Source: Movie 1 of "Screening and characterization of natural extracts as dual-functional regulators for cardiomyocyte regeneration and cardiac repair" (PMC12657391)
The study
The authors built a reporter line of mouse embryonic stem cells (R1) and used it to screen natural extracts for effects on differentiation into heart muscle cells. Cells were grown as hanging-drop embryoid bodies, then in suspension, and plated on gelatin on day 5.

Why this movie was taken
It is part of the validation of the reporter line. H2B-mCherry (red) was knocked into one copy of Tnnt2, the cardiac troponin T gene, so nuclei of cells that switch on Tnnt2 should be red. Single panel, one fluorescence channel, live differentiated cells. The day of differentiation, frame interval and scale are not given, and no clock or scale bar is visible in the frames seen. The text does not mention an extract for this movie, but treatment is not stated explicitly.

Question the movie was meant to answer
How do the differentiated, reporter-labelled cells behave over the recording?

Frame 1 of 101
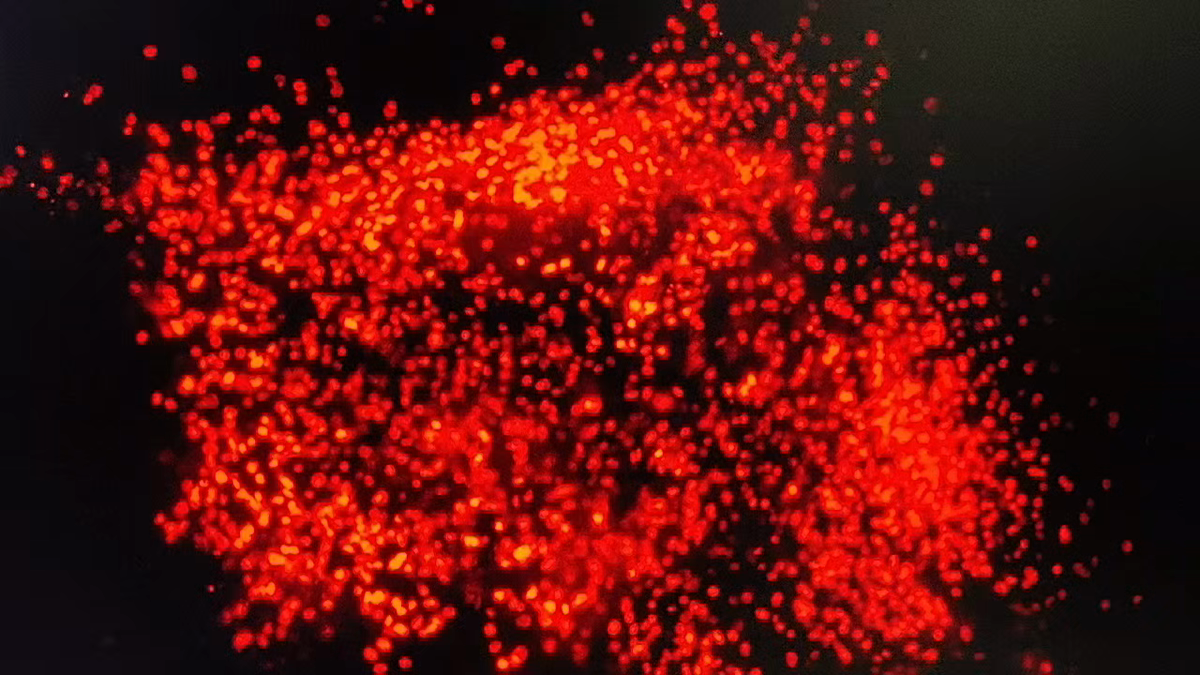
These cells are the outgrowth of a plated embryoid body in which many have committed to the cardiac lineage and switched on Tnnt2. The gene encodes cardiac troponin T, which anchors the troponin complex to tropomyosin on the thin filament; when calcium binds troponin C, the complex shifts tropomyosin and lets myosin pull. Here the locus also drives H2B-mCherry, a histone that packs into chromatin, so each spot is the nucleus of a cell that has expressed Tnnt2, while sarcomeres and cytoplasm stay invisible. Because H2B is long-lived, brightness reflects accumulated expression more than current transcription.

Well over a thousand nuclei are labelled. They crowd into dense ridges, where haze between them suggests several cell layers, and thin to single nuclei at the margin, where cells have probably spread over the gelatin. The brightest nuclei may have expressed more reporter, or may overlap or be compacted. Dark gaps could hold Tnnt2-negative cells or none.

Troponin T expression does not prove a working contractile apparatus, and one frame cannot show beating. The movie can test this: contracting, coupled myocytes should carry neighbouring nuclei back and forth together, whereas migration would rearrange them and changing expression would alter their brightness.

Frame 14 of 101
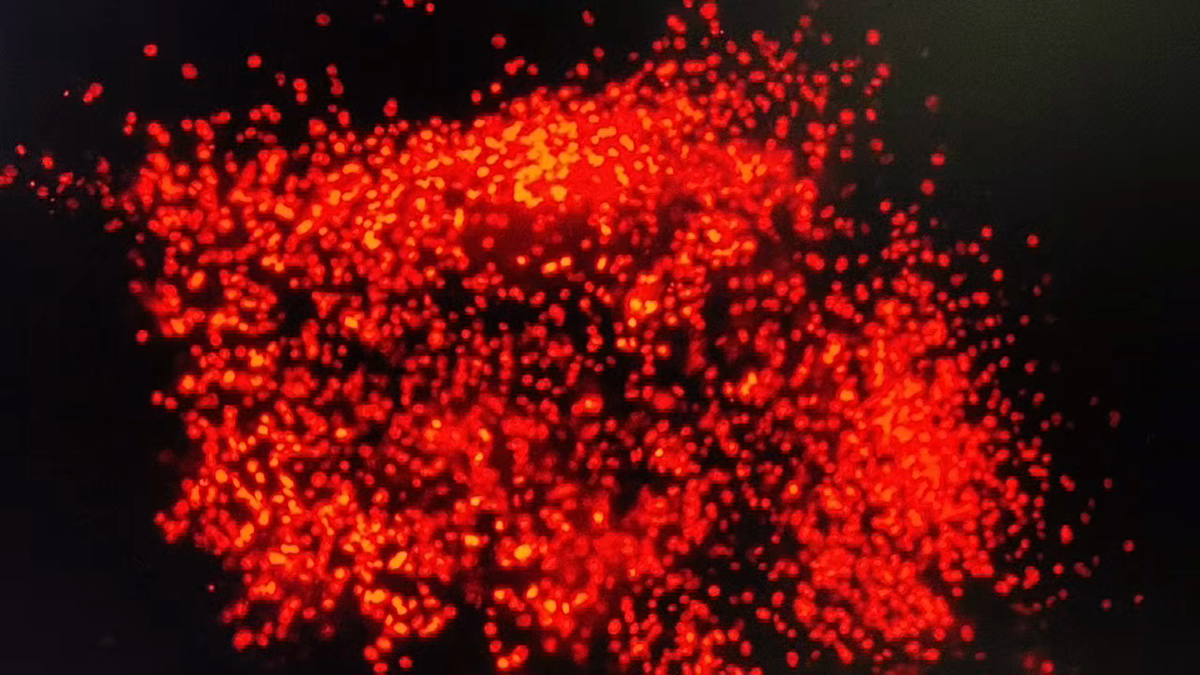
The troponin T-expressing cells hold their arrangement over this interval, with no clear contraction, migration or division. Nuclei in the dense upper ridge, the clusters beneath it and the sparse margin keep the same neighbours, and no new labelled nuclei clearly appear. Nuclei toward the right margin sit very slightly farther out while those on the left stay put. A weak pull or relaxation in the sheet could do this, but the shift is too small to separate from slight image distortion.

The stable pattern suggests that little time has passed compared with the hours usually needed for migration or reporter build-up, though the frame interval is unknown. It does not show that the cells cannot beat: myocytes in embryoid bodies often rest between spontaneous beats, and a brief twitch could fall between the frames seen. A repeated, shared displacement of neighbouring nuclei that returns to this arrangement would be the evidence for beating.

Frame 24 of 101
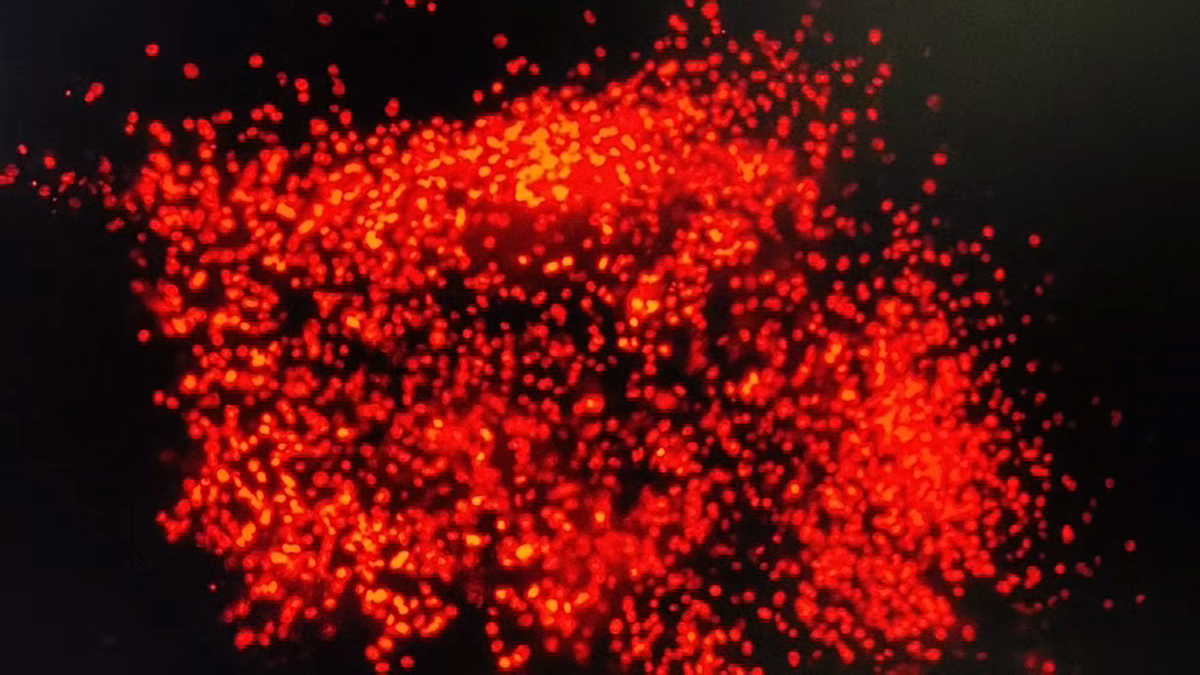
The troponin T-expressing cells stay mechanically quiet over this interval, with no visible beat, migration or division. Nuclei in the ridges, looser interior and margins keep the same neighbours and spacing, and no nucleus clearly gains or loses reporter. The only displacement is a tiny sideways shift shared by both margins, including isolated nuclei outside the sheet. A contraction should draw nuclei toward a focus and then release them, so this is more likely drift of the view. The slight rightward offset noted earlier was probably the same kind of drift, which weakens the idea of a pull in the sheet.

No pulse appears in the closely spaced frames, so a large, sustained contraction is unlikely here. The cells could be resting between beats, too immature to contract, or shortening too weakly to move their nuclei detectably. H2B-mCherry cannot separate these, because it reports Tnnt2 expression rather than calcium or sarcomere activity.

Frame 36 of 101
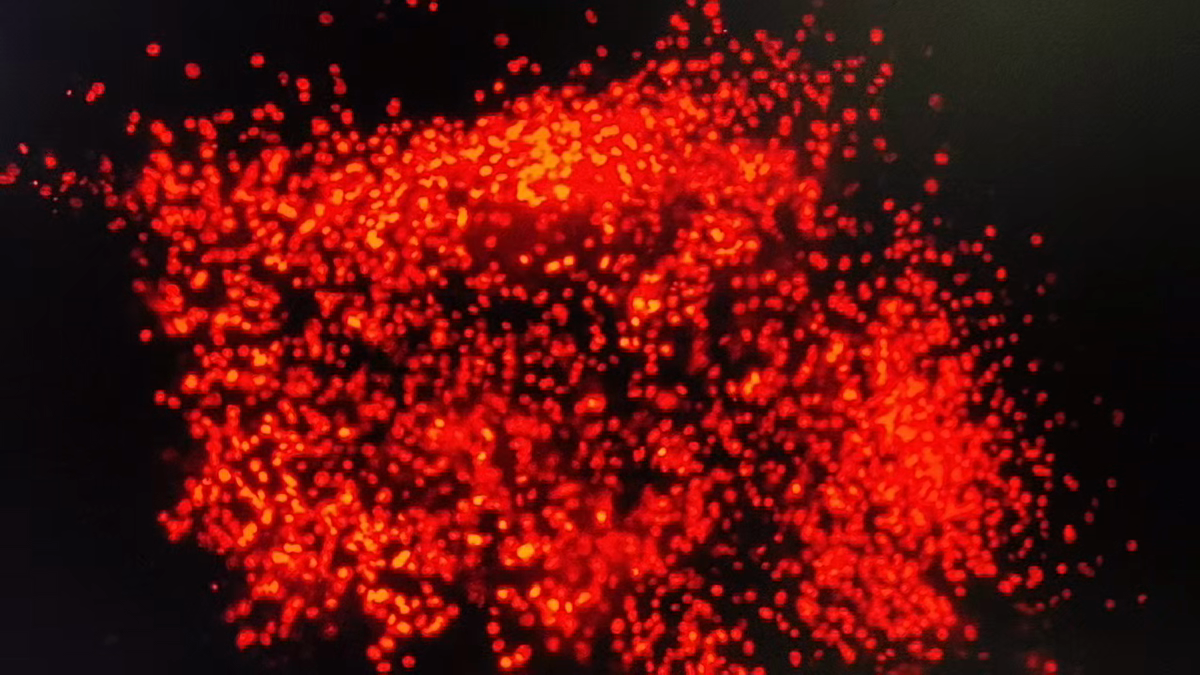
The troponin T-expressing cells remain at rest, with no visible contraction, migration, division or change in reporter level. In the crowded ridge on the right, where stacked myocytes would be expected to pull hardest if they were coupled, nuclei keep the same neighbours and spacing in every frame examined. The tiny offset by the end is shared by isolated nuclei on both sides of the outgrowth, which again fits drift of the view.

How much this silence means depends on the unknown frame interval. If the movie plays at ordinary video speed, little more than a second has passed. Clusters of mouse stem cell-derived myocytes often beat about once a second or slower, so this could still be a pause between beats, when calcium is low and troponin-tropomyosin holds myosin off actin. If the frames are minutes apart, single beats could be missed, and the stillness would instead argue against rapid migration.

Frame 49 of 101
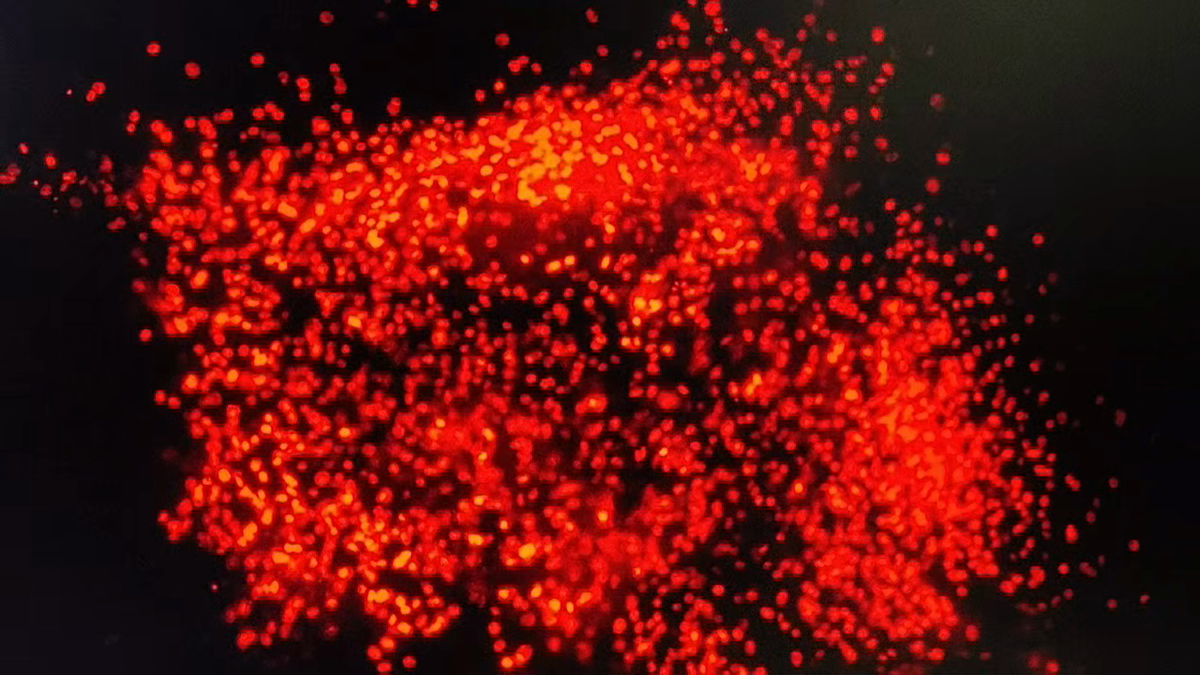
The troponin T-expressing cells stay at rest for almost all of this interval, but a local pull may be starting at its end. Up to the last frame or two, nuclei in the right-hand ridge and the looser cells beside it keep their neighbours and spacing, apart from drift and a slight change of image scale that carries isolated nuclei as much as packed ones.

At frame 49 nuclei in the loose strip between the ridge and the interior shift by about a tenth of a nuclear diameter, while the left part of the sheet and the isolated nuclei beyond the ridge do not share this movement. A local change of this kind cannot come from uniform drift. It could be the first shortening of coupled myocytes in or beside the ridge, tugging the loosely packed cells next to them, although one frame at so small a size is not proof.

No nucleus clearly gains or loses reporter, divides or changes neighbours.

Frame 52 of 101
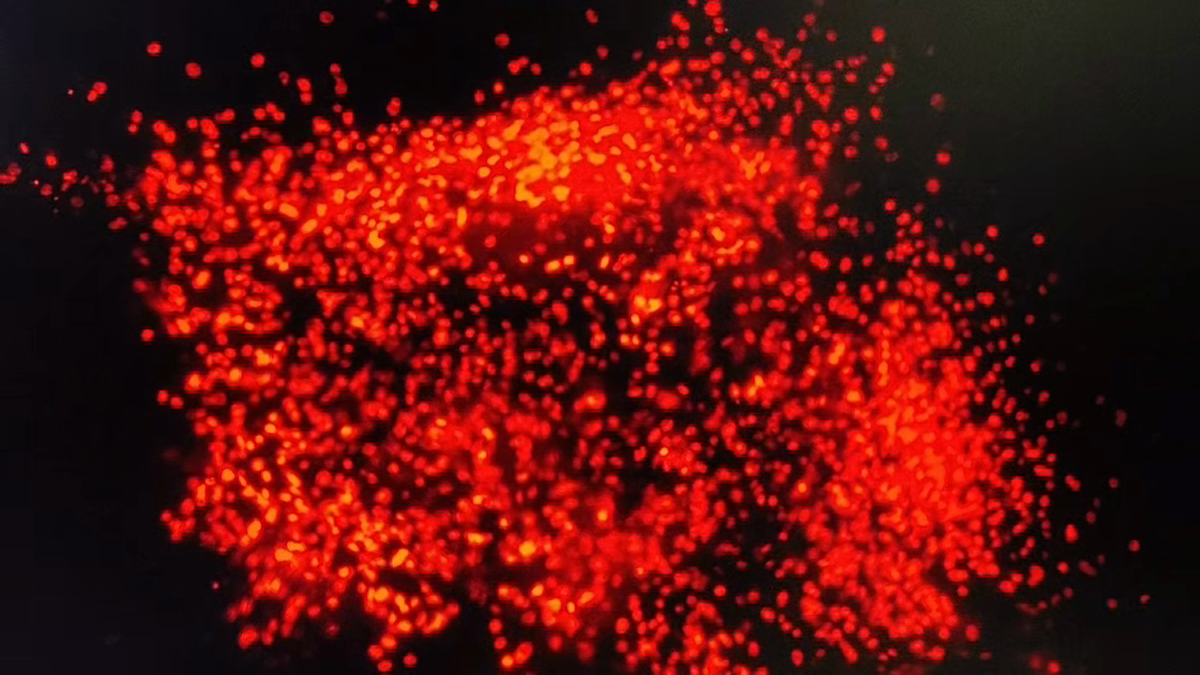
The troponin T-expressing sheet now contracts. The pull starts on the right, where nuclei in the loose strip beside the right ridge move toward the ridge and nuclei inside the ridge draw together. About one to two frames later the left part and the upper ridge follow, with left-margin nuclei moving inward and central nuclei moving the opposite way to meet them. By frame 52 many nuclei have moved about a quarter of their own diameter, while isolated nuclei beyond the right ridge move much less. Neither drift nor a change of image scale could bring nuclei together in two places at once.

The likely cause is a calcium rise in coupled myocytes: calcium binds troponin C, tropomyosin uncovers actin, and myosin shortens the cells, which drag passive neighbours along. The right-to-left delay suggests an excitation spreading through the sheet, although nothing here reports voltage or calcium. The speed, over a few frames, and the unchanged neighbours argue against migration. Recoil to the starting positions would complete a beat.

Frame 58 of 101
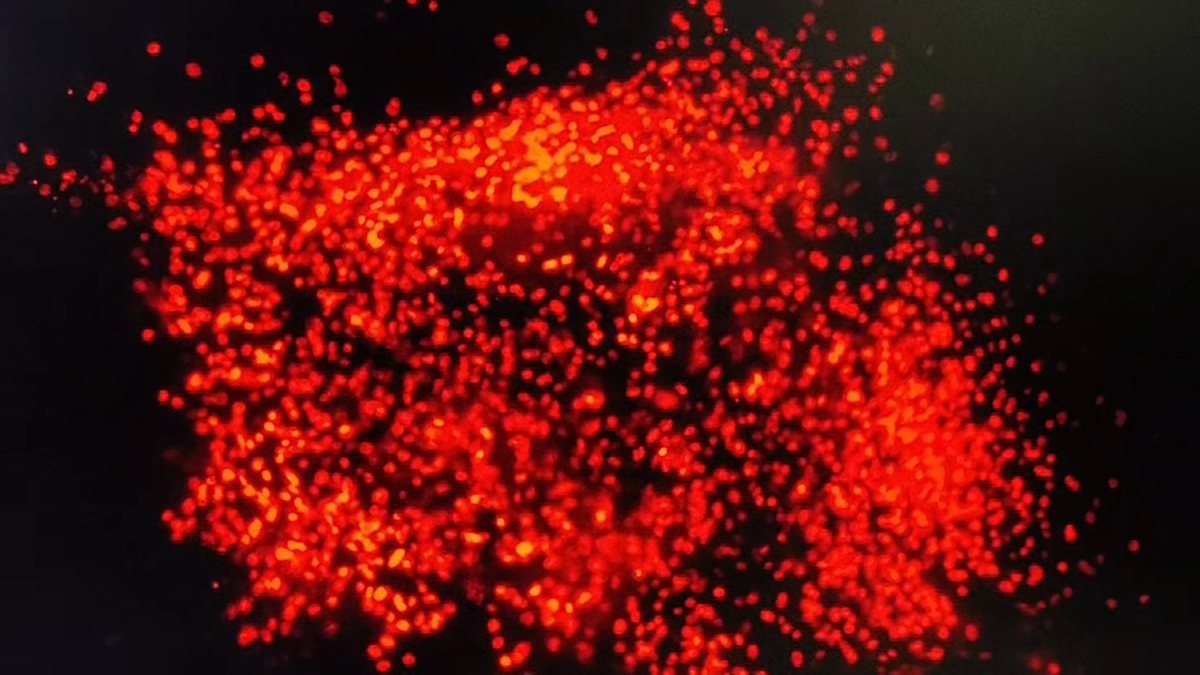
The contraction of the troponin T-expressing sheet reaches its peak and is held. The right side is fully shortened by about frame 53 and then begins to ease, while the left part and upper ridge keep tightening slowly until about frame 57. At the peak the most displaced nuclei have moved about half a nuclear diameter. The two contracting regions, one across the left interior and upper ridge and one in the right ridge, lose roughly 3 to 6 percent of their area, and the sparse strip between them is stretched by up to about 5 percent as both sides pull on it.

This is what a mechanically linked tissue does when its strong parts shorten and its weaker or less populated parts give way. Two shortening regions do not require two pacemakers: in human stem cell-derived myocyte sheets, one spreading excitation can start contraction at several sites (PMC7511828).

Neighbouring nuclei keep their order and isolated nuclei beyond the right ridge shift little, so active shortening with passive stretch fits better than migration or image movement.

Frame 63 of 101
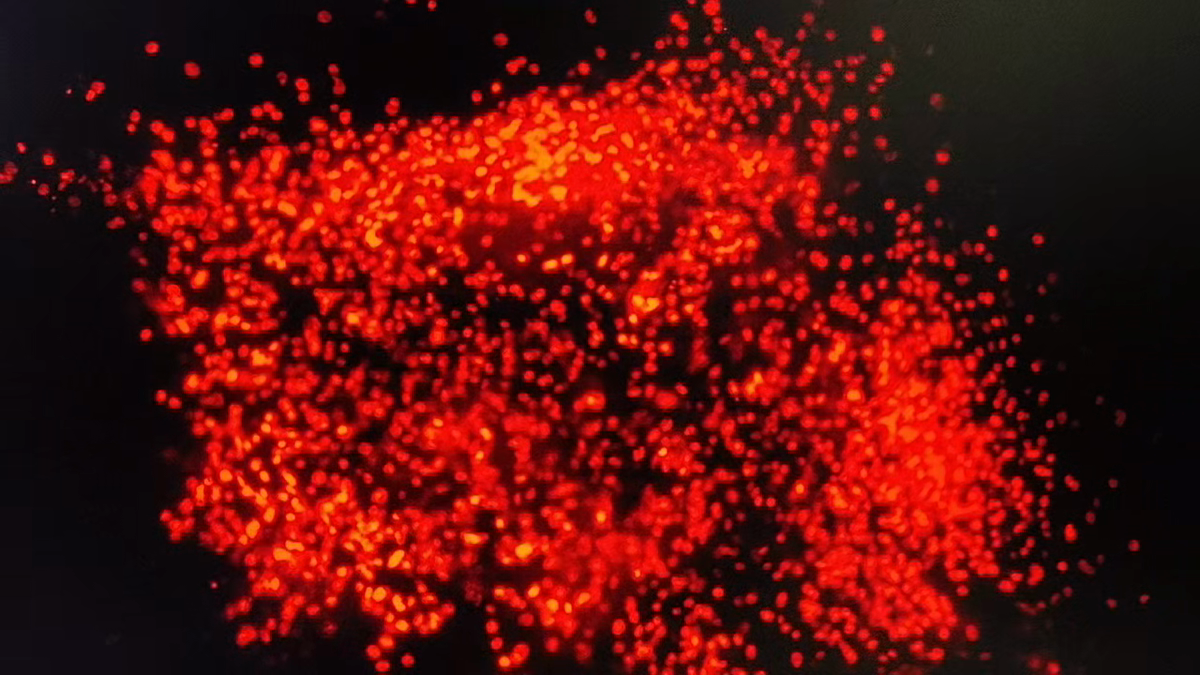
The troponin T-expressing sheet has begun to relax, slowly and across its whole width. Nuclei of the left part ease back outward and have recovered about a quarter of their inward displacement by frame 63, while the upper ridge and the right side have recovered somewhat less over the same frames. The stretched strip between them starts to narrow again. A small sideways drift of the view adds to the outward movement at the left margin, which is why isolated nuclei there also shift.

Relaxation probably follows calcium being pumped back into the sarcoplasmic reticulum and out of the cells, so that tropomyosin again blocks myosin, while stretched neighbours and matrix pull the shortened cells back. The return is much slower than the pull, which took only about four frames. That asymmetry is expected of a muscle twitch, where force falls only as fast as calcium is cleared and crossbridges detach.

Neighbours and reporter levels do not clearly change.

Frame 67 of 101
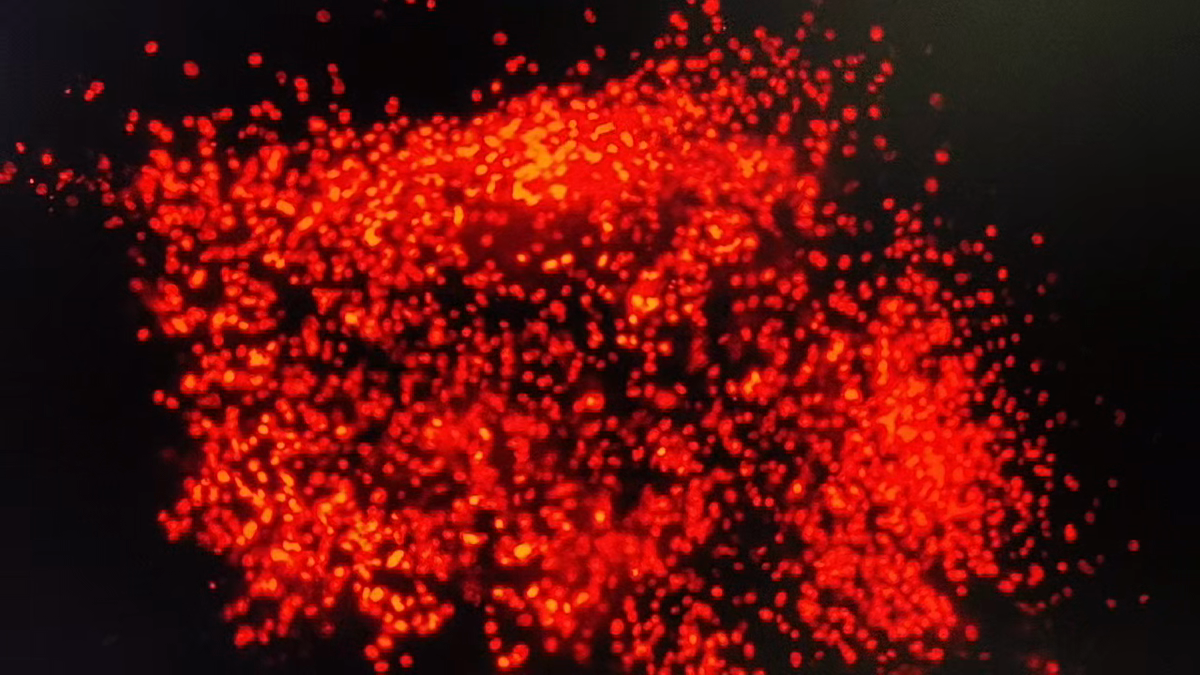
The troponin T-expressing sheet continues to relax, and the right side is ahead. By frame 67 nuclei in and beside the right ridge keep only about two fifths of their peak displacement, and the left part about half, while the upper ridge still holds about two thirds. The region that contracted first is therefore also among the first to let go, which fits a wave of activation whose relaxation follows in roughly the same order. Differences in calcium clearance or in local stiffness between regions could give the same pattern.

The view also drifts slightly toward the left, so the left margin appears to move outward faster than it really recoils. Within the sheet, though, nuclei on opposite sides of each contracted region separate from one another, as drift alone could not make them do.

Neighbours keep their order and reporter levels do not clearly change, so migration or new Tnnt2 expression is unlikely. No second inward pull appears yet.

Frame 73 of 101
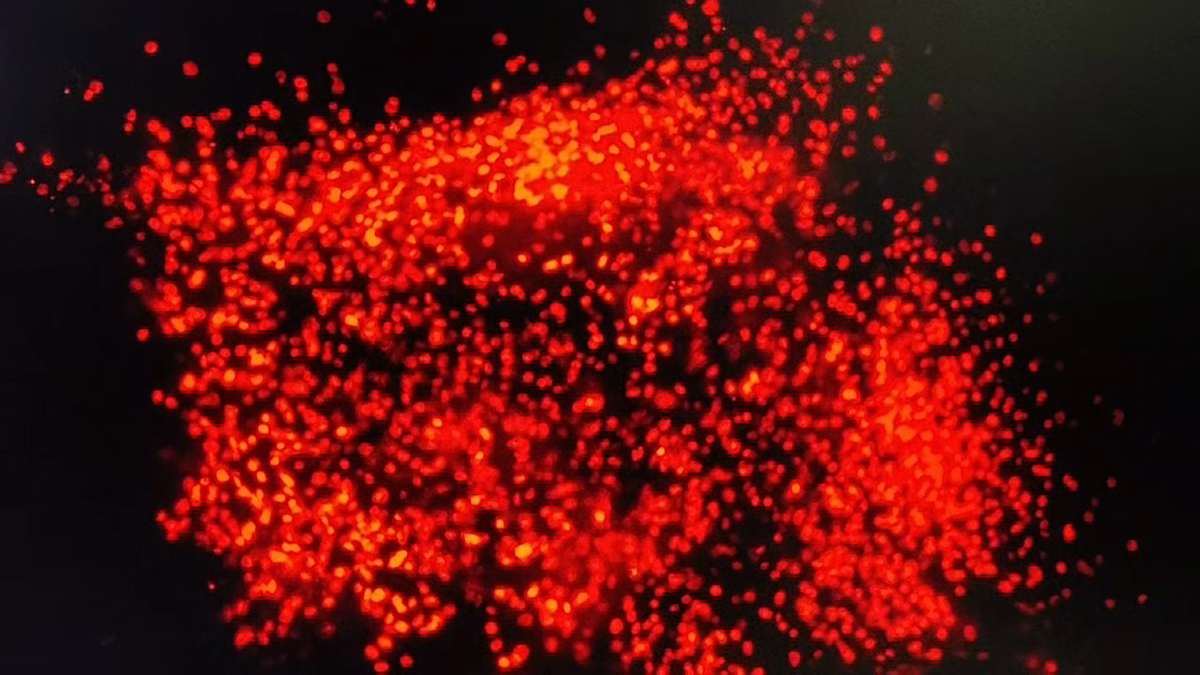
The troponin T-expressing sheet is completing its relaxation. The return speeds up over these frames: the left part falls from about half of its peak displacement to about 15 percent by frame 73, and the right side, already further recovered, nears its starting shape. The upper ridge lets go late, and the strip that was stretched between the two contracting regions narrows back. Isolated nuclei beyond the right ridge shift sideways with everything else, which is drift of the view added to the recoil.

Calcium has probably fallen to resting levels in most of these myocytes, leaving tropomyosin over the actin sites, while elastic junctions and matrix restore the layout. Nuclei return toward the places and neighbours they had before the pull, so the displacement was elastic. With the rapid pull and slower recovery already seen, this makes a near-complete contraction and relaxation cycle. Whether the tissue beats rhythmically is still open, because no second pull has followed.

No division or clear change in reporter is evident.

